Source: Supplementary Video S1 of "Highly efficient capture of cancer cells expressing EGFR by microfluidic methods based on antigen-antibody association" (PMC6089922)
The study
The authors coat a transparent polymer microfluidic chip ("polymer CTC-chip") with different antibodies against the receptor EGFR, pass suspensions of cultured cancer cells through it, and test how antibody type and the cells' EGFR level relate to capture.

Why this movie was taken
To look at cell motion inside the chip during a capture test. The cells are KYSE220, a human esophageal cancer line (about 1.3 × 10^5 EGFR per cell). The chip surface carries the anti-EGFR antibody cetuximab, held by an anti-human IgG layer. Cells in PBS with 1% bovine serum albumin (2000 cells/mL) are pumped through at 1.5 mL/h. Single panel, apparently transmitted light on an inverted microscope with a video camera; no fluorescence colour is evident. The large round outlines are microposts, 100 µm in diameter and height; the elongated ones are two posts joined together. The small round bodies are much smaller than the posts, and some are already beside posts in the first frame. No clock or scale bar is visible; flow direction and frame interval are not stated.

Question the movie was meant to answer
How do the flowing cells move in the chip, and how do they behave when they meet the antibody-coated posts?

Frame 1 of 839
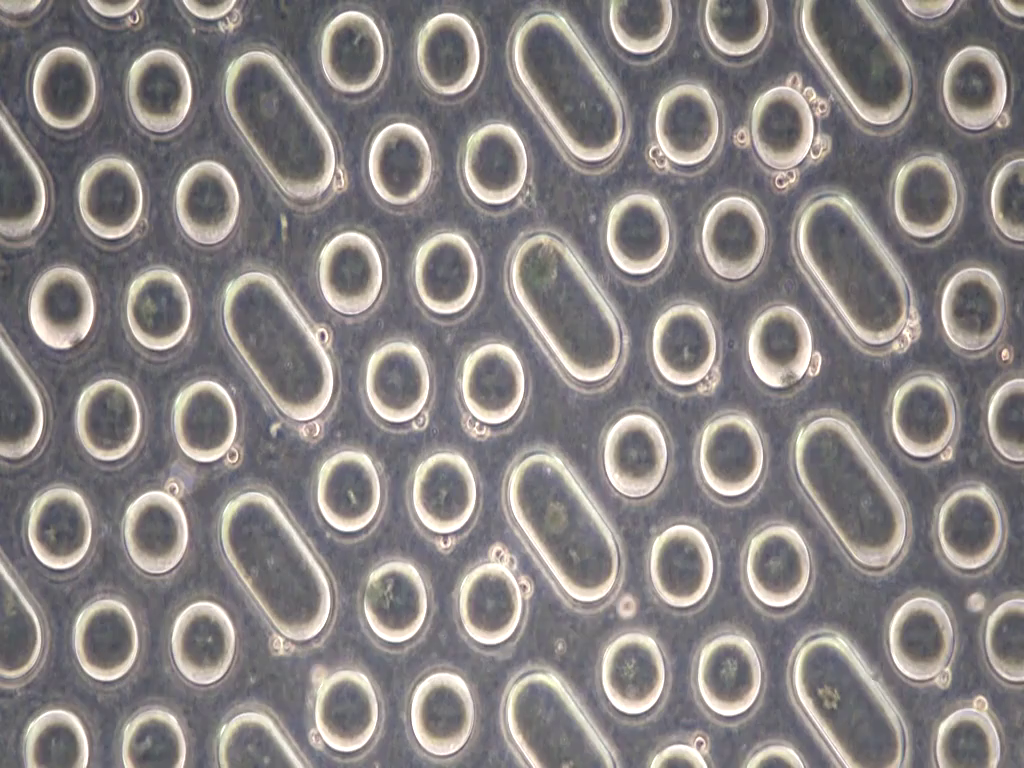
KYSE220 carcinoma cells, detached and suspended in buffered saline, are being carried through a forest of posts whose surface presents cetuximab, held by an anti-human IgG layer. Cetuximab recognises the extracellular part of EGFR, so a cell that touches a post can form many receptor–antibody bonds at once. At this scale flow is laminar: cells largely follow streamlines that split around each post, and contact requires a path passing within about a cell radius of its surface. Capture then depends on whether enough bonds form during that brief contact to resist the fluid drag. Albumin in the buffer should limit nonspecific sticking. The movie tests what cells do between posts and at that contact.

Capture seems to be under way already: small round cells, roughly a fifth of a post's width, sit against many posts, singly or in small groups, while other posts are bare. They often occupy the same side of their posts, probably where the flow delivers them, although its direction cannot be read from one frame. The groups may reflect repeated arrivals or cell–cell adhesion. The cells remain rounded, with no obvious spreading. A few bodies lie in the open gaps, probably in transit. A still image cannot separate bound cells from those merely touching.

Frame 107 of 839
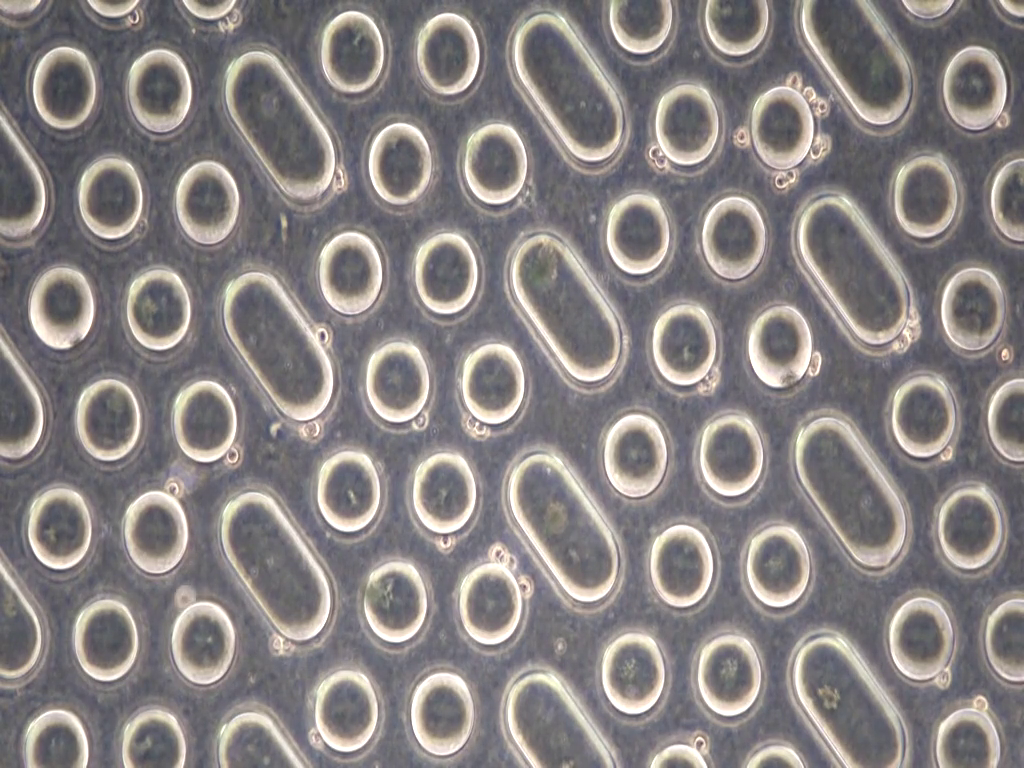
The posts now sort the carcinoma cells into two populations: those held and those carried past. The cells and clusters already on the posts keep their positions through more than a hundred frames of continuing flow, so they are probably bound rather than just touching, with enough bonds to withstand the drag. EGFR–cetuximab is the likely link, but without an antibody-free surface, nonspecific sticking cannot be excluded.

The three free cells seen earlier have left by about frame 65, skirting several posts closely; either they never touched or they formed too few bonds. One more cell follows a similar winding lane. It crosses about three-quarters of the field in roughly 50 frames, then loses more than half its speed by frame 107 as it enters the gap between two posts. Many held cells sit on flanks facing the oncoming flow, supporting the earlier suggestion about delivery. No new capture is evident, so most passages here end without arrest.

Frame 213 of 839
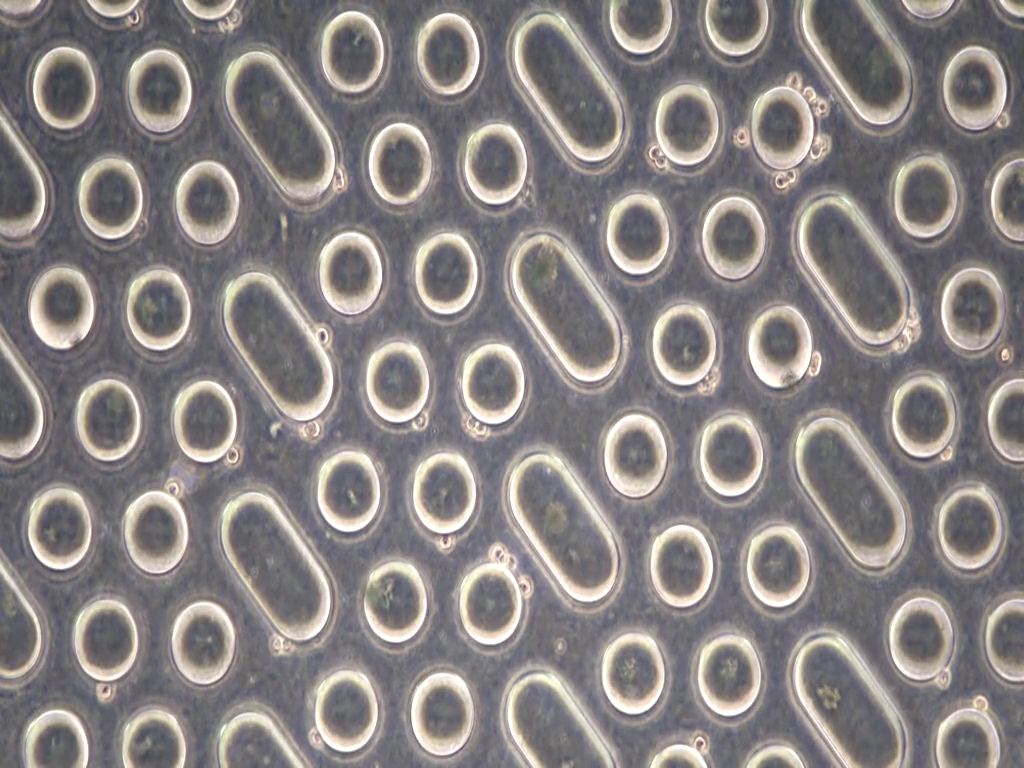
A carcinoma cell is captured here, and the process is gradual. A free cell seen earlier between posts reaches the facing flank of a neighbouring post, then follows its surface for roughly a quarter turn. It travels several times more slowly than the earlier free cells and slows to a creep by about frame 160. It drifts about half a cell diameter further, more and more slowly, and from about frame 180 stays in place to frame 213.

Probably EGFR–cetuximab bonds break at the cell's rear as drag pushes it on while new ones form ahead, until enough accumulate to balance the drag. Slow fluid near the wall could also explain the first creep, and weak local shear may aid the stop; rolling and sliding cannot be told apart.

This qualifies my earlier reading: resting positions need not mark first contact, since cells can move along a post before stopping. The other held cells stay put and rounded, with no clear detachment, suggesting that arrest, once complete, is durable under this flow.

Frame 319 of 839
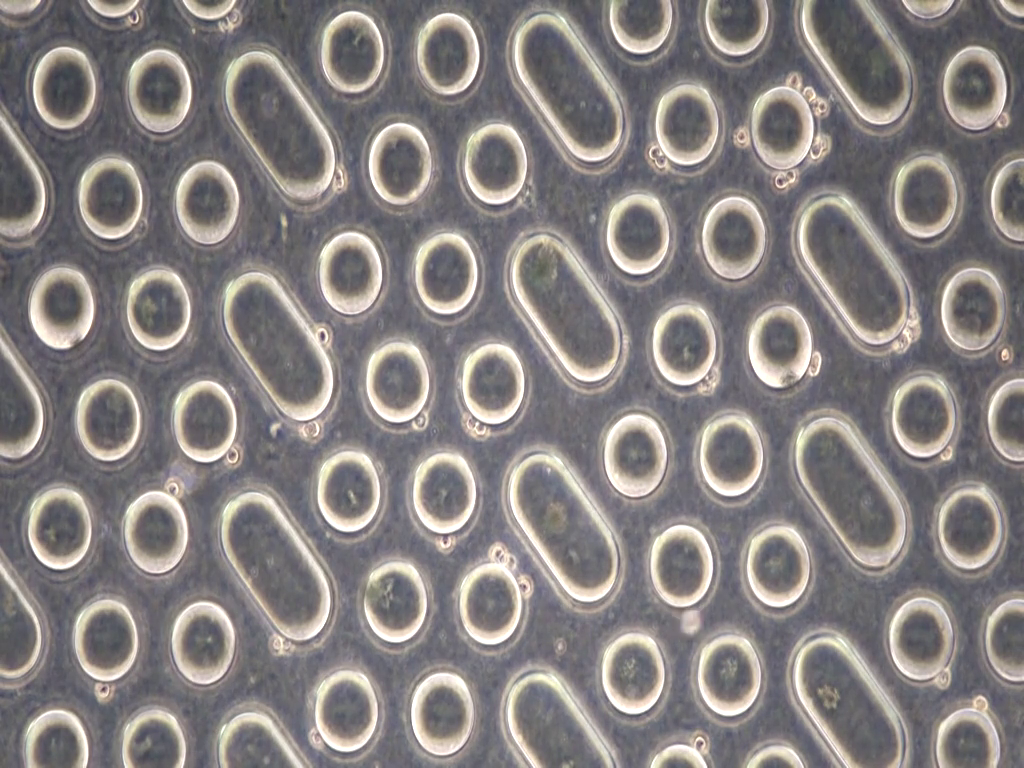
Delivery of new cells nearly pauses, while the adhesions already formed keep holding. The pumped suspension supplies only about 50 cells per minute to the whole chip, so quiet spells in one small field are expected. Between frames 213 and about 300 only smaller, fainter bodies, probably debris or out-of-focus material, drift through; several move as fast as free cells, so the flow itself has not stopped. A carcinoma cell then enters from upstream by frame 303 and has covered about a third of the field by frame 319. It appears pale and blurred because it is moving, and it passes close under a post without slowing to a stop, so this is transit rather than capture.

The cell captured earlier stays put, as do the clusters. Its bonds have therefore resisted drag for well over a hundred frames, strengthening the case for firm adhesion; more bonds may be forming, but the movie cannot show that.

A small body in an open gap also stays fixed, apparently clear of any post. It is probably stuck to the channel floor or ceiling, so bodies in gaps need not be in transit, as I first suggested.

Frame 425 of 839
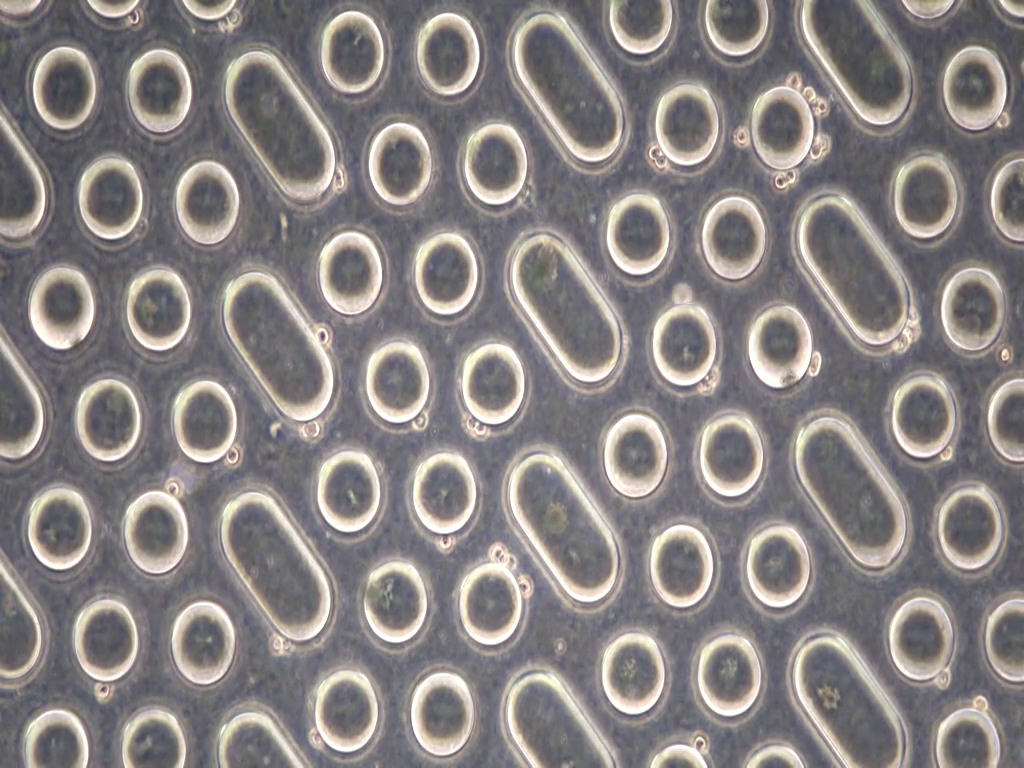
The flow carries one carcinoma cell past several posts without arresting it, while another nearly stalls against a post and is released again. The pale body of frame 319 was a cell in transit: it crosses the rest of the field in about 60 frames, skirts several posts without stopping, and is gone by about frame 380. Either fluid kept a thin gap between it and the antibody, or contact was too brief for enough EGFR–cetuximab bonds to form.

The second cell enters from the same upstream side around frame 379. It passes the post bearing a held cell, then runs up against the facing flank of the next post and, around frames 409–421, moves at only about a tenth of its earlier pace. This resembles the approach to capture, yet by frame 425 it has rounded the post's rim and is back near free speed. Flow divides on a facing flank, so nearly still fluid there can explain the stall; brief, weak bonds are possible but not needed. Slowing beside a post therefore does not by itself signal capture.

The held cells and clusters stay in place and rounded, so arrest remains durable while passing cells still mostly escape.

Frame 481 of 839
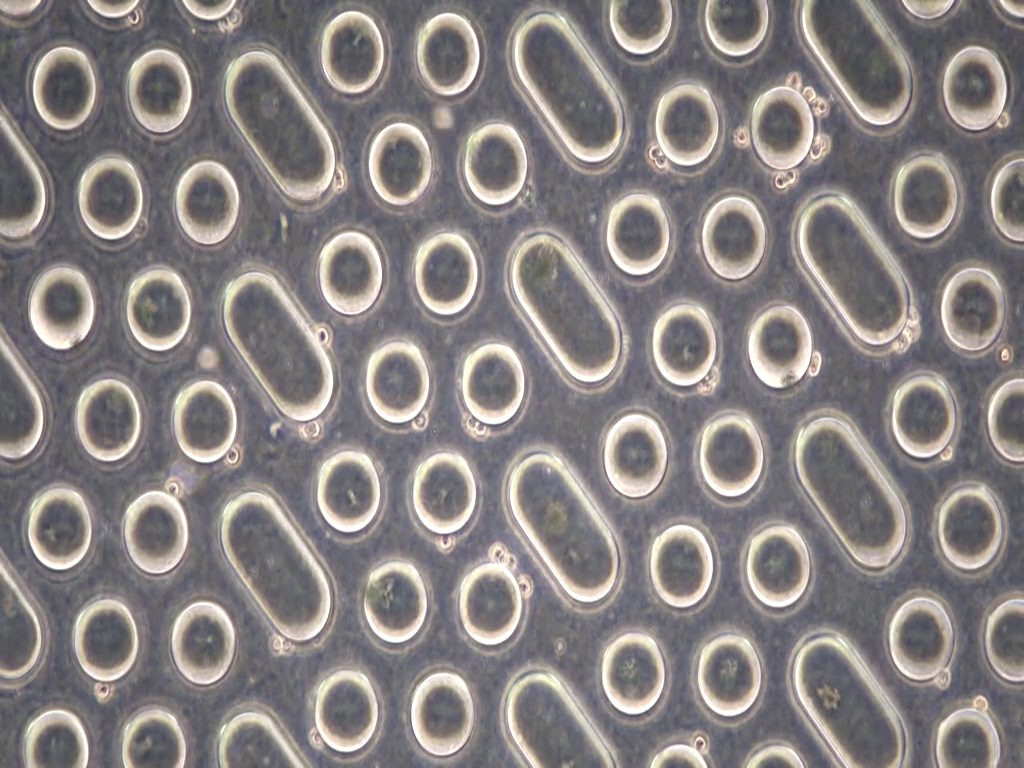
Near-stalling proves a repeated part of free travel here rather than a step to capture. The carcinoma cell that stalled on a post flank just before frame 425 speeds through the next gaps, then slows again to a fraction of that pace along the flank of an elongated post around frames 453–472. It appears to pass very close to the cells held at that post's end, yet pulls away by frame 481. A second cell follows a neighbouring winding lane, skirts the post most heavily loaded with cells, rounds an elongated post and remains free.

Such stop-and-go travel is expected where flow divides near a post and its wall slows the fluid. Brief, weak EGFR–cetuximab contacts could add drag, but are not needed to explain it. That the same cell slows and recovers twice makes a mostly hydrodynamic cause more likely.

Held cells keep their places, and neither traveller visibly joins them, so existing clusters do not guarantee capture of the next cell.

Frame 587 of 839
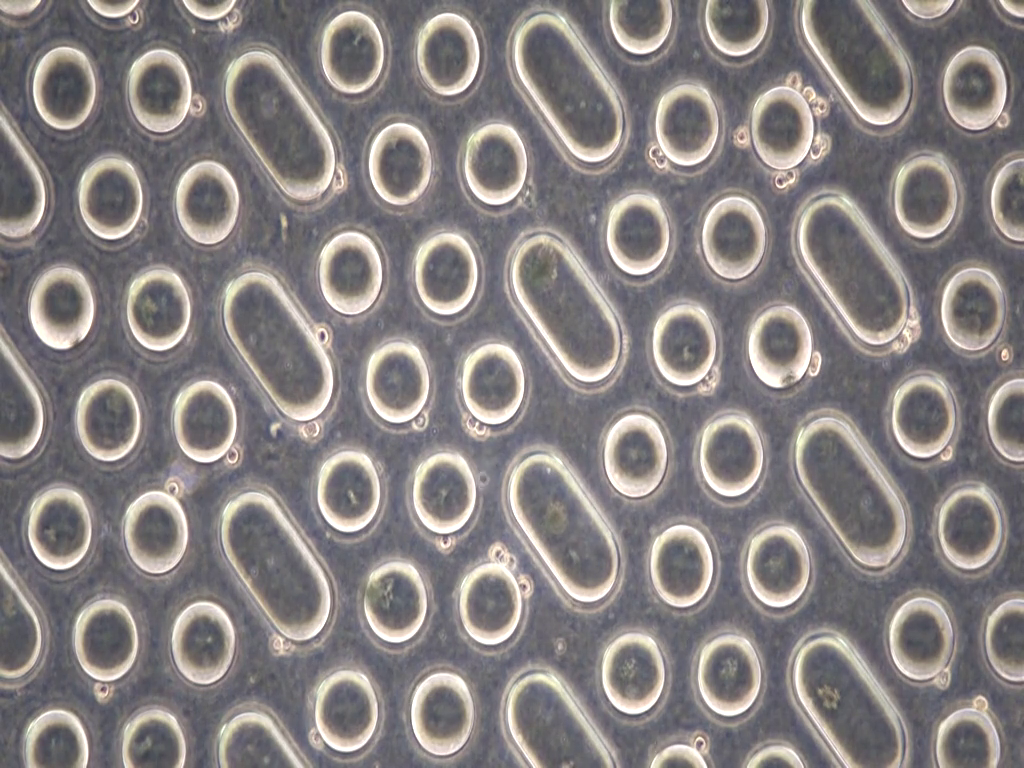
A second carcinoma cell is being captured in view, this time on a previously bare post flank. It is the traveller that rounded the elongated post; the other free cell leaves by frame 499. The arriving cell meets the flank facing the flow and slides about one cell diameter by frame 516. It then holds almost motionless to about frame 547, shifts about a third of a diameter by frame 570, and creeps only slightly more by frame 587.

Its average pace after frame 516 is roughly a hundredth of free travel, and the hold lasts far longer than the reversible stall before frame 425. Near-stagnant fluid on the facing flank probably gives the cell time to form bonds, but adhesion, probably EGFR–cetuximab, best explains such prolonged holding. The small shift suggests that some bonds break under drag and others re-form, so arrest is not yet complete.

A smaller body, about half a cell's width, winds through at perhaps a third of cell speed, lingering beside posts and moving on. The captured cell stays rounded, and the older captives hold, showing that capture does not require an existing cluster.

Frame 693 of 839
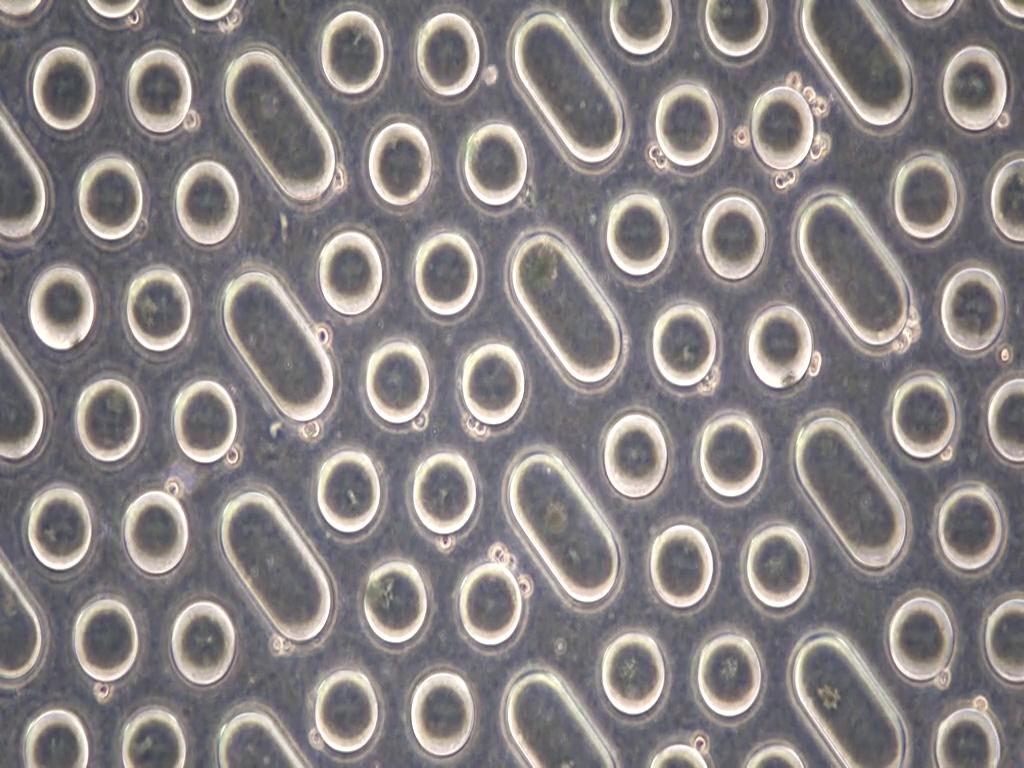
The newly arrested carcinoma cell has slipped and caught again, so its adhesion is still being renegotiated. It stays nearly still on its post through about frame 622, shifts about half a cell diameter around the flank by frame 640, then creeps on by roughly a third of a diameter, ever more slowly, to frame 693. This hold–slip–hold pattern, a larger version of the shift before frame 570, fits bonds, probably EGFR–cetuximab, failing as a group under drag while others form at the new site. Sliding away from the facing side probably exposes the cell to stronger shear, so this arrest remains less secure than the others. No neighbouring captive shifts with it, which argues against a general flow surge.

A free cell enters around frame 635. It passes within about a cell diameter of the cluster on the most heavily loaded post, slows to a fraction of its pace along the flank of an elongated post around frames 667–675, then speeds up and is beyond it by frame 693. Proximity to captives again does not ensure capture, and older captives stay rounded and fixed.

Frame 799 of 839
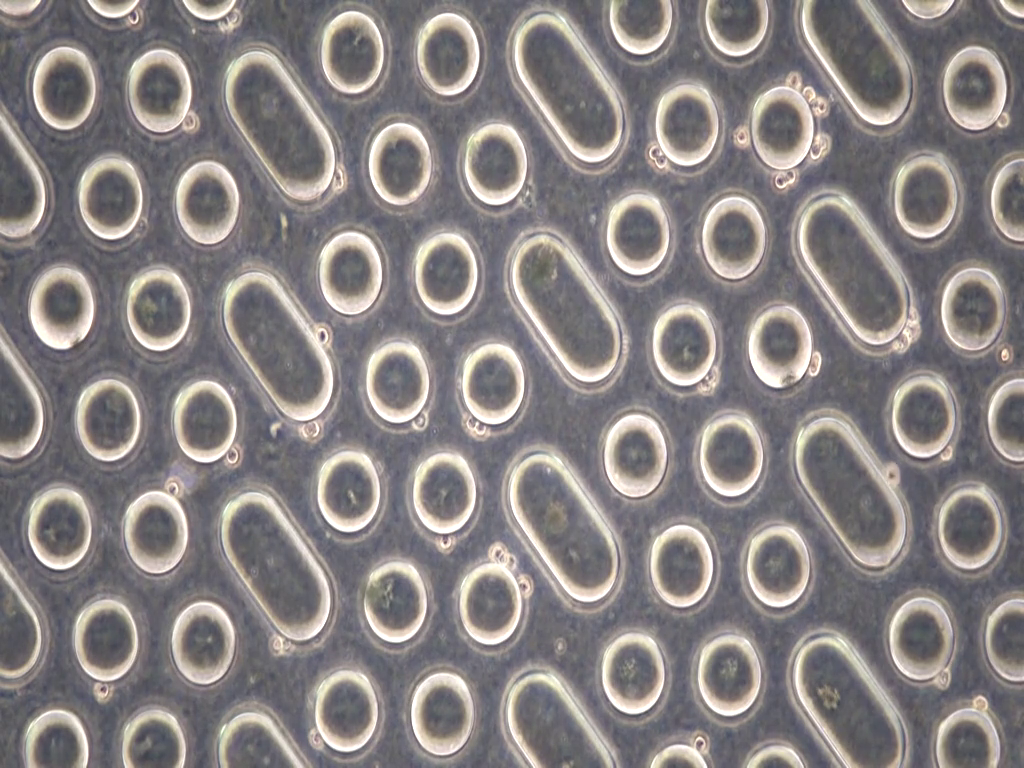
The adhesion that slipped earlier now holds: the second captive moves no more than about a seventh of its diameter between frames 693 and 799, close to the steadiness of the older cells. Enough bonds, probably EGFR–cetuximab, seem to have formed at its new site to balance the drag, so my view of it as less secure is weakened, although its bond number remains unknown.

Meanwhile, passage without capture remains common. The traveller of frame 693 continues downstream and leaves around frame 729. A smaller, paler body, perhaps a small or out-of-focus cell or a fragment, passes a bare post near frame 728 and is carried right through the field by about frame 795.

Another cell enters upstream by frame 781 and reaches the facing flank of a bare elongated post by about frame 795. Flow divides there, which probably brings the cell close enough for receptors to meet antibody. By frame 799 it is running along the flank at less than half its arrival speed, rounded and apparently at the rim. Slow fluid at the wall or early bonds could both explain this, and earlier cells lingered at such places and escaped.

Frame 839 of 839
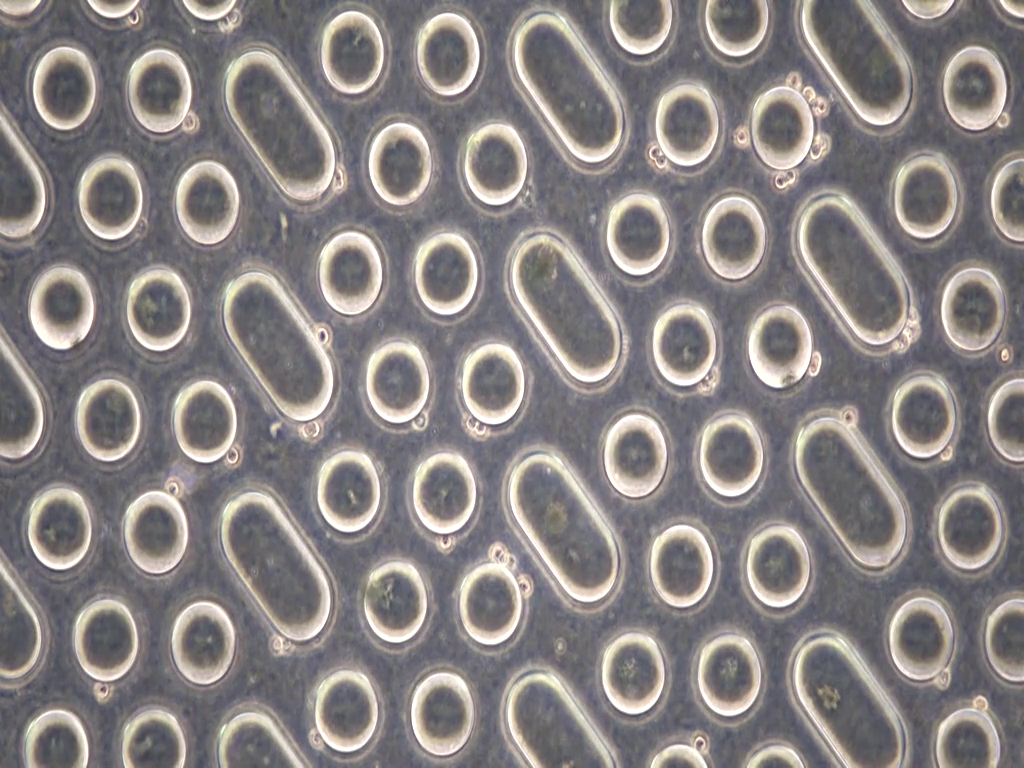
The carcinoma cell on the elongated post is caught after a short slide, the third apparent arrest in view. From the flank it follows the post's surface for four to five cell diameters toward the rounded end, at perhaps a third to a half of free-flow speed. It brakes sharply around frame 812, all but stops by about frame 818, and creeps only a fraction of its diameter more by frame 839. Slow fluid near the wall could explain the slide, but not a cell nearly still on a shoulder while small pale bodies are still swept past nearby. Adhesion, probably EGFR–cetuximab bonds accumulating until they balance the drag, explains it better. This stop is more abrupt than the earlier creeping arrests, perhaps because bonds formed quickly or the local antibody was denser. The hold lasts only some 20 frames, and another captive slipped after a longer one, so its permanence is unproven.

The older captives and clusters remain fixed and rounded, with no clear spreading or detachment: capture here is occasional, often preceded by sliding, and durable once secured.

